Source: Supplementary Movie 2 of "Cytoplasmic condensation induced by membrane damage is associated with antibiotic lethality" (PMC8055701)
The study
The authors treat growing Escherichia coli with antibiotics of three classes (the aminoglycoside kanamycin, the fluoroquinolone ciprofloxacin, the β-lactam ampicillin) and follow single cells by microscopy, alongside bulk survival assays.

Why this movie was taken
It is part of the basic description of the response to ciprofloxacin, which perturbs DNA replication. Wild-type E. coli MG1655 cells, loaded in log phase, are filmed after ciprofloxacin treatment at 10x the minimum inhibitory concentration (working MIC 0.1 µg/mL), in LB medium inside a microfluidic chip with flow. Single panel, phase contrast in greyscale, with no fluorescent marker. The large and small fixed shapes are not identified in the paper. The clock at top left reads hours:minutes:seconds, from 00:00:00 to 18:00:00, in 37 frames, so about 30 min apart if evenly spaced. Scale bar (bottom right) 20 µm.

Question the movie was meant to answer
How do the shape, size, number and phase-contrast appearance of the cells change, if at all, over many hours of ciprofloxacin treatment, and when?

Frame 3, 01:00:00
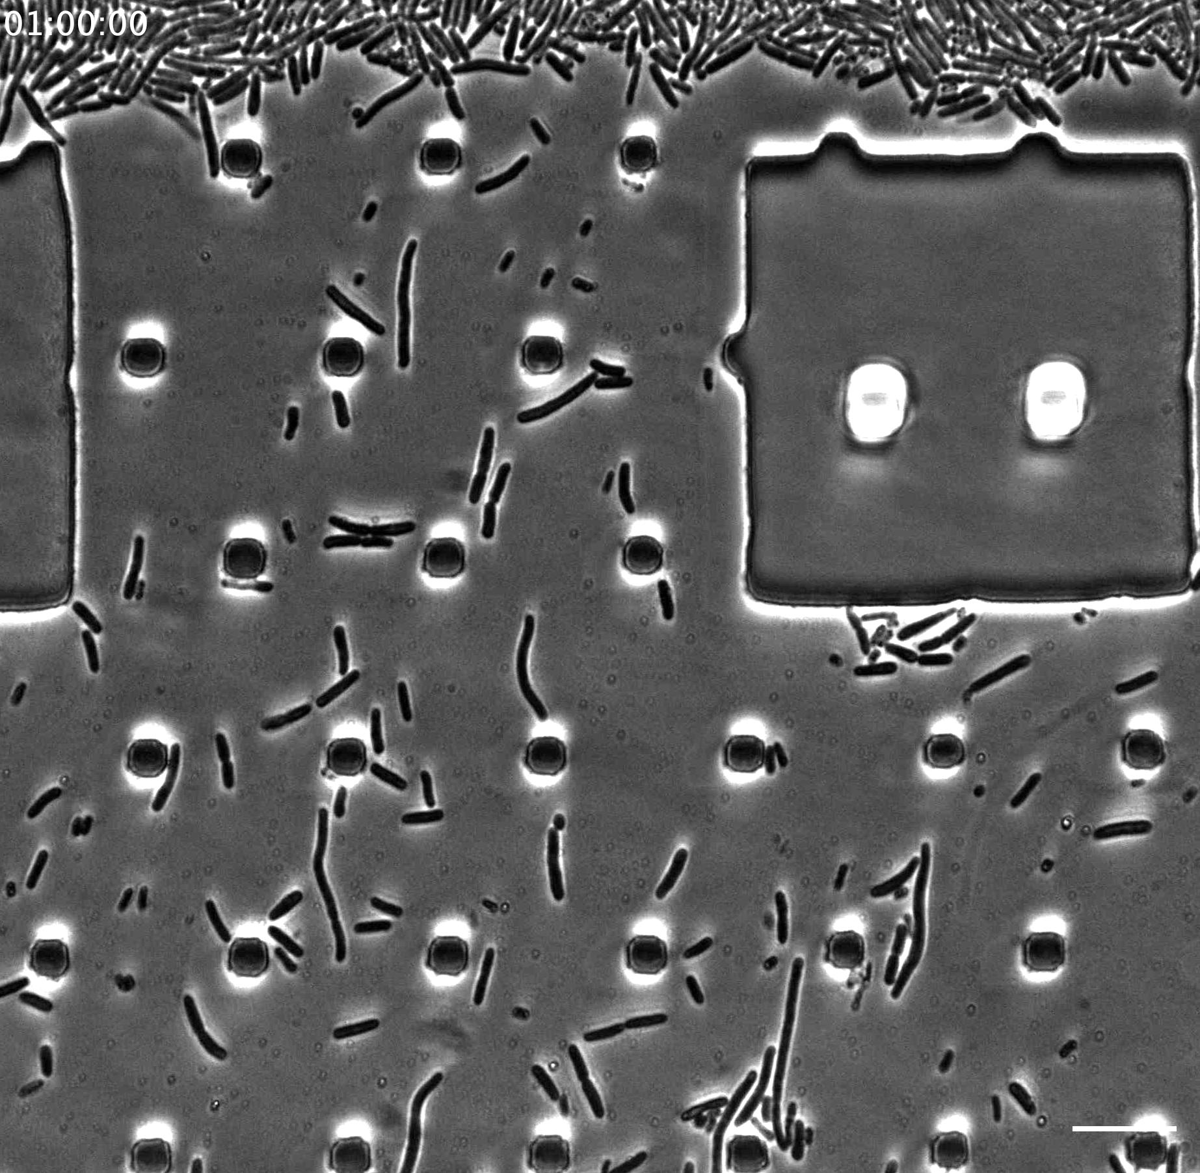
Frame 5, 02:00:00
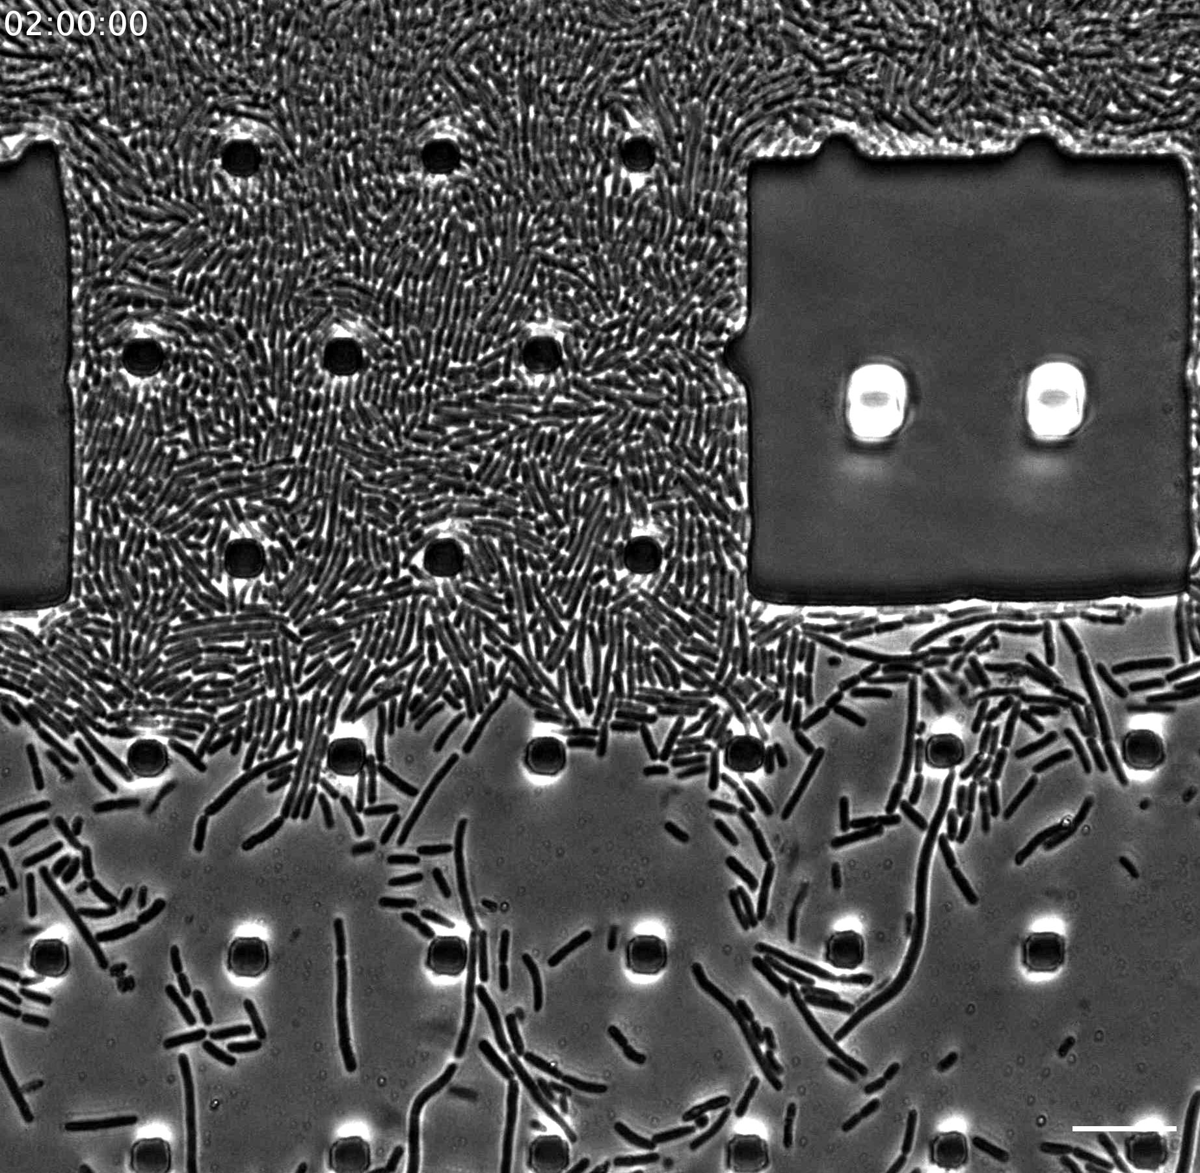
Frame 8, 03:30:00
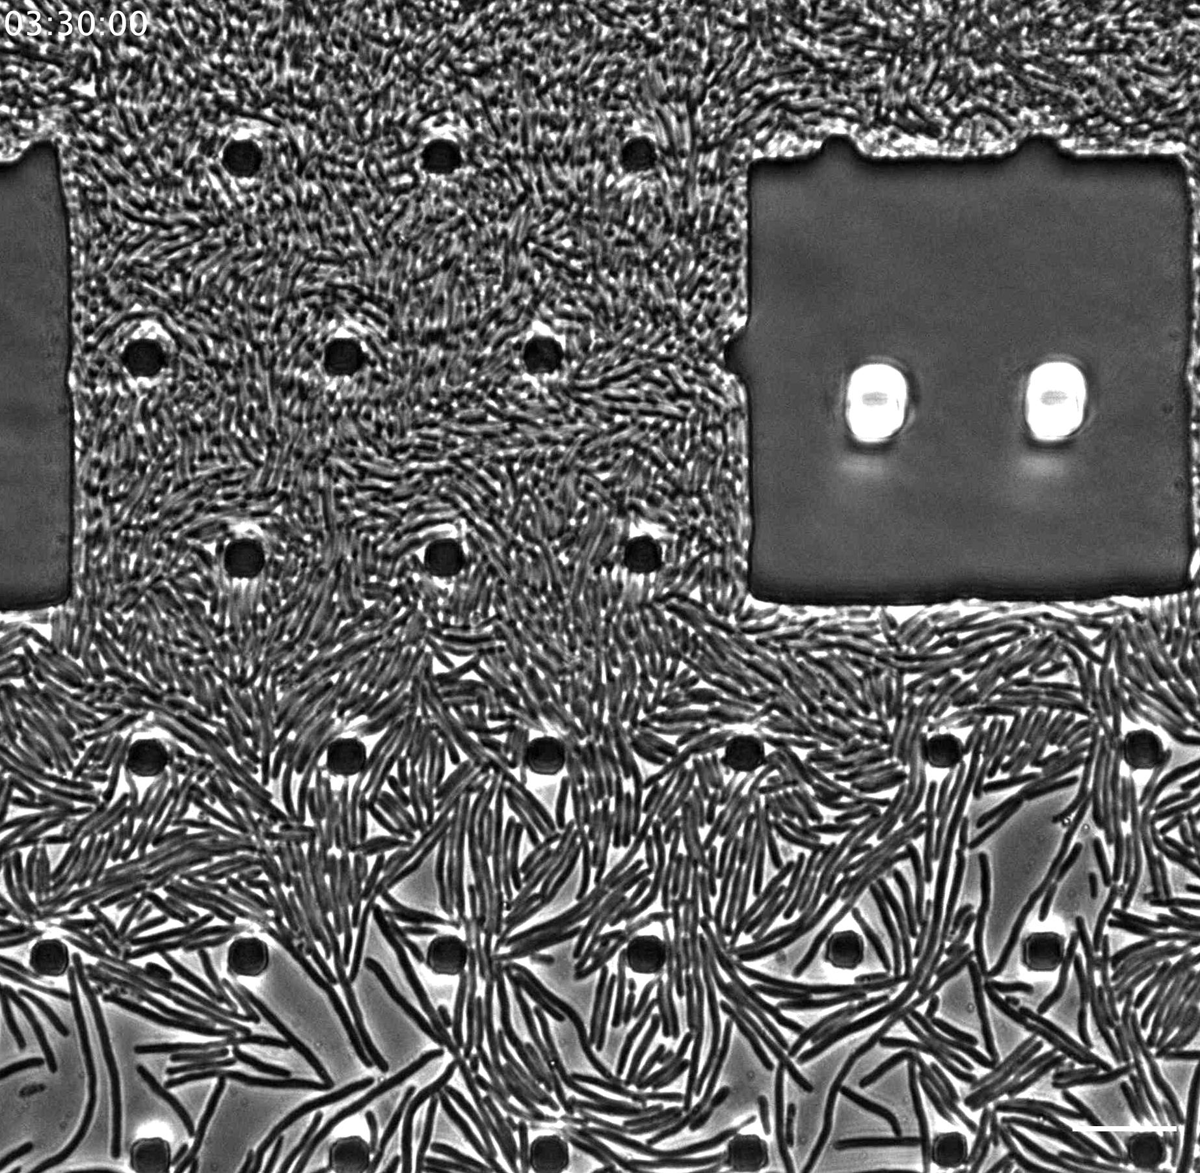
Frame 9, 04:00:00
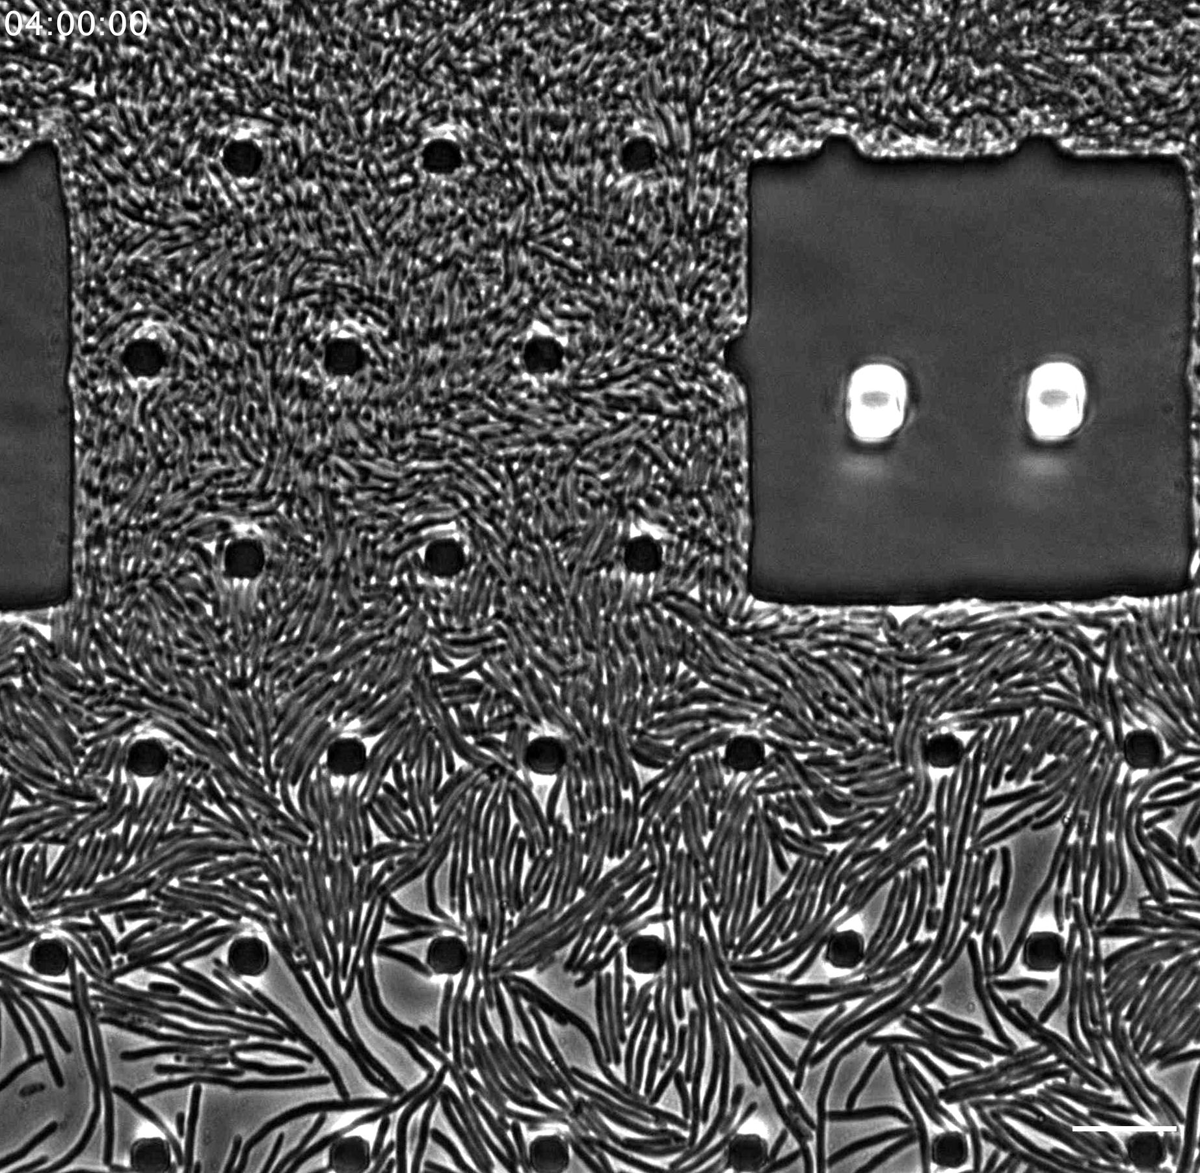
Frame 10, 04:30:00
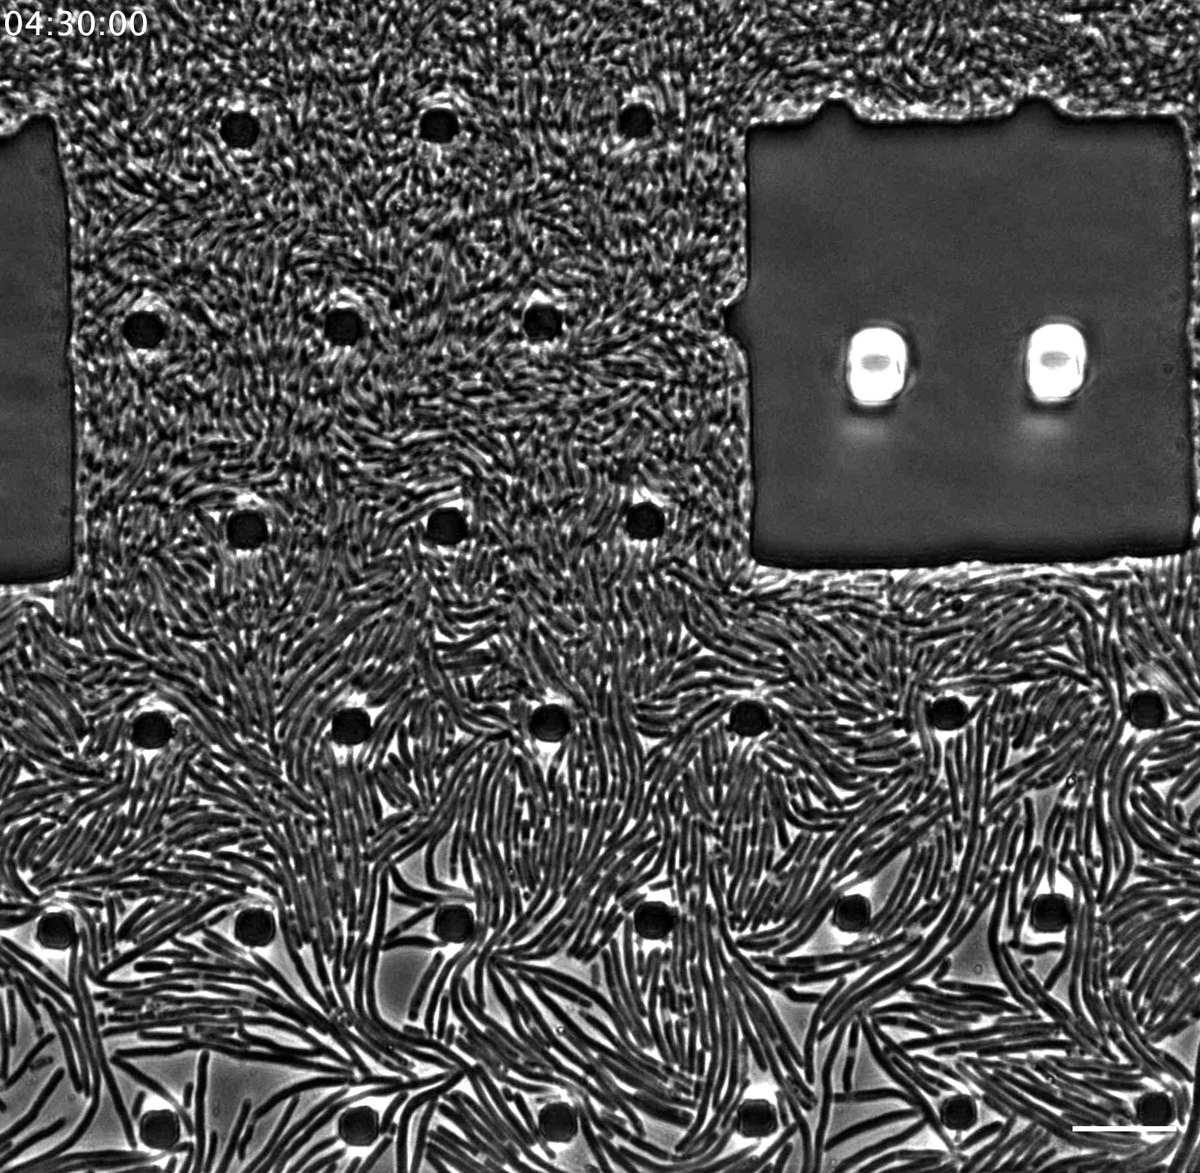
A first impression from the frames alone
Lasting spatial split: short-looking cells in the dense sheet, filaments at the sparse side. Seen: under one nominal treatment, cells among the lower posts become long, smooth and curved by 03:30-04:00, while resolvable cells in the sheet still look short, and the split lasts to 18:00. Known: quinolone filamentation needs continued growth, and slow-growing or starved cells are often more tolerant. Inference: crowding may create a nutrient, oxygen or drug gradient, so cells that stop growing early never filament. The short zone could be a protected subpopulation, but tilted cells would also look short in projection.

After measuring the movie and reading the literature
Crowded bacteria settle earlier and look shorter
In one movie of ciprofloxacin-treated bacteria, the image of the crowded sheet stops changing about two to three hours before that of the loosest area, where long filaments form, but whether the crowded cells really stopped growing, or only look short because they tilt and stack, cannot be told.

The decisive tests are missing. There is no Z-stack, untreated chip, growth reporter or washout of this field, and no cell was followed. What follows is one field of one movie.

Ciprofloxacin blocks division while cells keep growing, so a treated E. coli becomes a filament only while it can elongate. The reader saw short-looking cells in a dense sheet and filaments beside it. The difference is there, but it develops. At 01:30 sheet segments average 5.2 um, between two lower bands at 6.2 and 4.8. By 03:30 the sheet reads 3.5 um and the two lowest bands 12.2 and 14.9. Only those 2 of 6 bands lengthened after 02:00; the middle band fell from 7.6 to 6.0.

The sheet enters from the top as a colony of mostly short rods, moving about 50-65 um per 30 min. Its image then settles first: successive frames match at 0.6 from 02:30 in 6 of 14 rows, and from 04:30 in the 4 lowest. Such an order is expected if crowded cells stop growing before they can filament. That is inference. A jammed sheet can grow upward, round spots nearly double, mostly before 02:00, and the sheet's apparent length falls after 01:30. Arrest does not shorten cells; late division, tilt, stacking or blur could. I put early arrest at 0.40 and projection at 0.30 as main cause.

Other movies do not repeat it. At the end of Movie 5 (washout) and Movie 7 (glutathione), packed cells are at least as long as loose ones; earlier in Movie 5 they are slightly shorter. Movie 3 (100x MIC) has shorter dense cells, but from the start. These fields are smaller and the comparison is crude. Late drug entry into the sheet is open as well; the 5 min bead test does not describe packed cells.

Whether the sheet protects its cells is untested. Its image changes from 07:00 to 18:00, and no regrowth is seen.

The paper reports filamentation, its end at condensation and dose dependence. In the parts read it does not map these against crowding; Figs 2 and 4-7 were not opened. The nearest paper opened, on starved biofilms tolerant to ofloxacin, already gives the principle. What may be new is only the order of settling beside a filament gradient, so I score it low.

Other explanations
1. Projection: sheet cells tilt or stack and only look short. For: round spots 0.024 to 0.047 per um2, sheet segments falling after 01:30, blur, and some long curved cells near posts. Against: mostly resolvable short rods by eye at 01:30-02:00, then stable texture from 03:00. As main cause 0.30; as a contributor about 0.8.

2. Late or low drug in the sheet. For: end-to-end short rods and a fast front at 01:30-02:00, as in a dividing colony. Against: device saturation by beads in about 5 min, though not through packed cells. 0.15.

3. Different history: short cells pushed into a field with some long ones. For: the front and long cells at 00:30. Against: no consistent length difference at 01:30, and the two lowest bands lengthened after 02:00. 0.10.

4. Crowding alone, or other causes, 0.05. Against: the end of Movies 5 and 7 (dense 4.7 versus sparse 4.0 um; 5.1 versus 3.3). For: Movie 5 at 39 and 79 min (3.2 versus 3.5; 3.8 versus 4.2), but the contrast is small. An ordinary colony gradient without drug is untested.

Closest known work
Nearest paper opened: PMC3536669 (passages). E. coli biofilms starved of amino acids or carbon gain SOS-dependent ofloxacin tolerance; nutrient-limited niches are proposed. Same: crowded, starved cells respond differently to a quinolone. Differs: tolerance was measured, not a live map of length. Left as new: only the settling order beside a filament gradient, in one field.

PMC12074638 (passages): MG1655 under 1 ug/mL ciprofloxacin in microfluidics; growth and division arrest, filamentation after removal, identified persisters growing before treatment. It warns against calling non-growing cells protected.

Abstracts only, not opened: PMC9093743 (nutrient gradients and colony-level antibiotic response), PMC12106844 and PMC6411370 (mechanical limits in E. coli colonies; the first reports verticalised interior cells, which supports the projection rival), PMC10410211 (single-cell ciprofloxacin filaments).

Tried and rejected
- A split from frame 3: at 01:30 the sheet (5.2 um) lies between two lower bands (6.2 and 4.8).
- My earlier statement that the upper sheet was nearly still by 02:00-02:30 while others moved several um: withdrawn. Correlation there is only 0.42-0.55, and elsewhere too low (about 0.3) to give a displacement.
- My earlier statement that cells lengthen wherever motion continues: withdrawn; 2 of 6 bands lengthen and the middle band falls.
- Late-sheet segments as cell lengths: rejected.
- A protected sheet: untested. Its texture changes from 07:00 to 18:00 (correlation 0.65-0.77; 0.48-0.74 over all rows) and no regrowth is seen.
- Dense against sparse thirds in other movies: crude and biased at time 0 (Movie 7 2.8 versus 2.3; Movie 3 2.6 versus 3.2), so only weak evidence. Movie 3 ends at 2.0 versus 3.8, in the direction of the finding.
- Stage jump or dim frame as the cause: rejected, the difference is earlier.

